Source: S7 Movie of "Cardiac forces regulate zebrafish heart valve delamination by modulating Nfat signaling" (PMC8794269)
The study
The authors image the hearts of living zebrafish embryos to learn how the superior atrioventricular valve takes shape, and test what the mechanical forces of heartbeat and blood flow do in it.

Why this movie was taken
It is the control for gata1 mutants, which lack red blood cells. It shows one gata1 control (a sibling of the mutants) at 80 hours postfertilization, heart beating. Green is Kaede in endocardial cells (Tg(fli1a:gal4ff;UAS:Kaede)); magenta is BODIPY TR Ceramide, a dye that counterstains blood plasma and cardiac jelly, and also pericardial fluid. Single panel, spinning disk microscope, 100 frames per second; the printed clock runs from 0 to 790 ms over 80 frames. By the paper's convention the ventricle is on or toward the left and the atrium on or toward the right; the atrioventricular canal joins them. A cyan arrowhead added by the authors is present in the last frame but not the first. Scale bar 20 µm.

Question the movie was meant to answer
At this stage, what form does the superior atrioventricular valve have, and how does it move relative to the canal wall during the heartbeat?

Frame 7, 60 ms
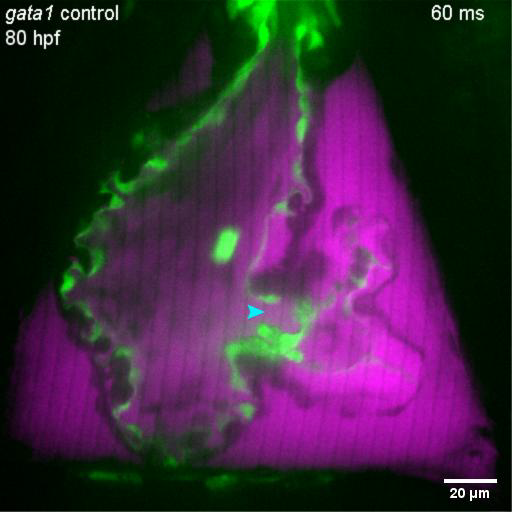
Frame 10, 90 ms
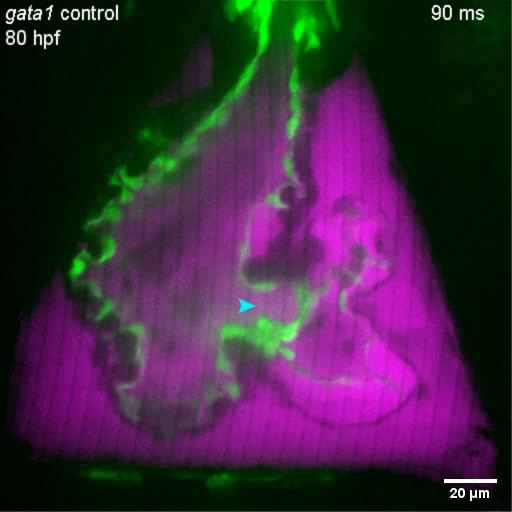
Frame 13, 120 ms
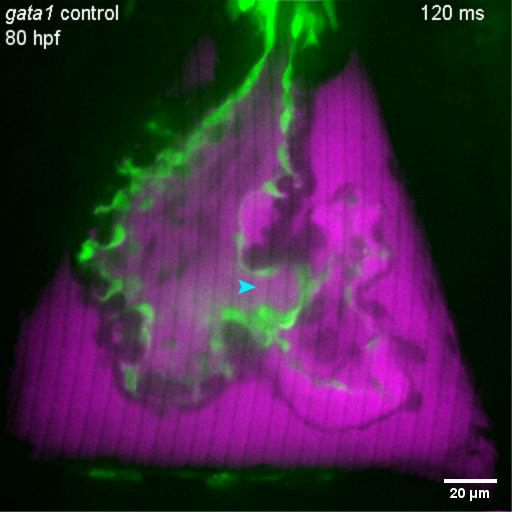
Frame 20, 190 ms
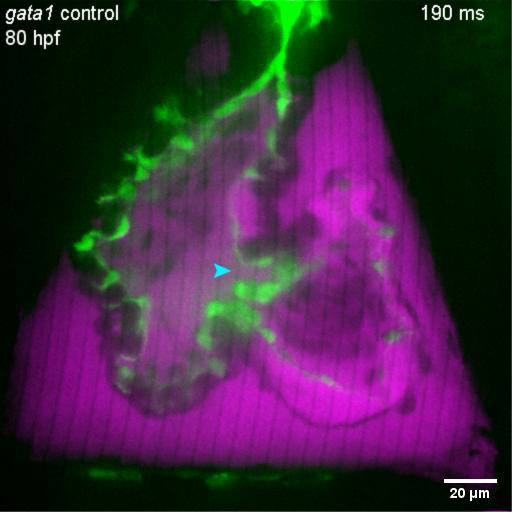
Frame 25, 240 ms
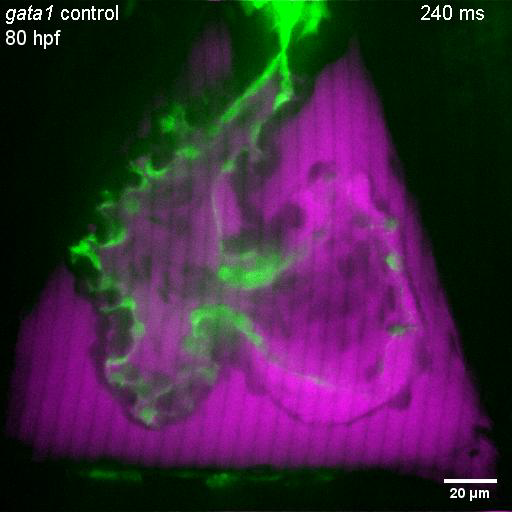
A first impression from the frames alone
The leaflet returns in two stages: the tip comes back first, pauses, and then the body lifts. Seen: the pocket narrows from about 11 to 6 µm, mostly between 140 and 170 ms, while the leaflet body still touches the inferior tissue. The pocket then barely changes, and only at about 190-210 ms does the body lift and the channel open. The second beat repeats this (460-490 ms, then 510-540 ms). Inference: the leaflet bends like a flexible sheet rather than turning as a rigid flap. The first stage begins with the valve still shut, so elastic recoil, decelerating blood or fading ventricular pressure are better candidates than flow through the canal.

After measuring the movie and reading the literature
Young heart valve's flap returns in two steps
In both complete beats of one zebrafish embryo heart, the pocket behind the inlet-valve flap half-emptied as the ventricle stopped ejecting and before the flap parted from its partner; the tip's distance from the canal wall then held for about 20 thousandths of a second while the rest of the flap swung up.

Cause is untested here: no pressure, 3D or faster imaging was available, and the result rests on two complete returns in one fish and one plane.

When the ventricle contracts, blood fills a pocket between the superior leaflet and the canal wall. The reader proposed that the leaflet returns tip first, pauses, and then the body lifts.

The tip's two-step time course is present in 2 of 2 complete returns. Its distance to the wall falls from 15.9 to 10.6 µm in frames 14-18, stays at 10.4 to frame 20, then drops to 7.8; beat 2 gives 15.8, 11.1, 10.6 and 8.1 µm. The hold is two or three samples.

The body does not wait. It starts within one frame of the tip and moves 4.6 µm during the hold. The tip is ahead only in proportion, at about 60% of its return against 37% for the body by frame 18. The tip-body segment first shifts at a steady tilt, then swings from about 26 to 1 degree at nearly constant length. A clear dark gap lies below the body throughout, but below the tip only from frame 21 or 53, so the tip is last to part from the inferior tissue in this plane.

Several measurements weaken a simple reading. The hold is relative to the wall: meanwhile the gap between tip and inferior crest grows from about 5.1 to 7.4 µm (beat 2: 4.6 to 7.0), so a firm latch is doubtful. The tip's image speed is nearly steady before and after the narrowing starts, whereas the wall stops at about frame 15; wall motion is part of the effect.

Ventricular texture motion toward the outflow stops at frames 14-15 and the outflow neck reaches its minimum by frames 17-18, and by 49-50 in beat 2. Narrowing starts then, before a channel is visible. Through-flow is therefore an unlikely trigger, and I infer early relaxation.

Of five other movies opened, one (76 hpf sham) shows narrowing before release; none gives a measured tip hold. The undelaminated mutant has no pocket; 72 hpf and 98 hpf mutant valves show no hold by eye.

The nearest paper is the source itself. Its S12A Fig shows this experiment as a single closed frame, and it reports that arrested hearts show the leaflet folded onto the wall (Fig 1F, S2B). That fits recoil, but arrest also removes pressure. What is left as new is the timing of the return. It is ordinary valve mechanics in a new leaflet; faster 3D imaging would test the hold.

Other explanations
1. Canal-wall kinematics as the main cause (about 20%): the wall stops rising at about frame 15 and shifts sideways about 6 µm, while the tip's own upward speed is nearly steady before and after. Against: the tip also moves about 5 µm from the inferior crest between frames 14 and 18 in both beats.
2. Through-plane motion faking the hold (about 10%): single slice in a rocking heart. Against: match scores mostly above 0.9, steady segment length, repeat in beat 2. But the same path would repeat each beat, so repetition does not exclude it.
3. Flexible sheet with the tip leading (reader; about 5%): for, the tip is proportionally ahead by frame 18. Against, the body starts within a frame and the tip-body segment turns as a unit; bending nearer the hinge is not excluded.
4. Elastic recoil alone: not separable. Arrest folds the leaflet but also removes pressure and tone.
5. Movie artefact: unlikely; no repeated frames, arrowhead masked.

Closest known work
Nearest paper opened: PMC8794269 (the source): same valve, open and closed states, contact with the inferior valve, folding at arrest. Left as new: the frame-by-frame return, its timing against ejection, and the wall-relative hold, in one fish. PMC13025464 (opened by keyword; review of forces in atrioventricular valve formation) and PMC11346936 (opened by keyword; medaka canal pressure drop and wall strain): the passages returned give no leaflet return phases. Abstracts only: PMC8284633 (200 volumes/s imaging of contraction and flow), PMC6831700, PMC4894956. From memory, large-mammal mitral leaflets are said to begin opening at the belly before the edges part; searches did not find such a paper, so it is only a lead. Six searches in all.

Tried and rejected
Ventricular size from the pericardial edge jumps between edges; not used. Outflow width at y=100 switches wall pairs; only the neck at y=60 used. Texture flow near the canal (V2) hit the search limit in ejection. Unrefined tip seeds at frames 18 and 50 replaced by refined ones. S6 sham leaflet tracking failed after frame 21; scale-bar length there not established, so pixels reported. A tip-latch reading was downgraded after the tip-to-inferior-crest gap was found to grow during the hold. Not run: 3D or faster tracking (no such data here), tip tracking in S3, S9 and S4.

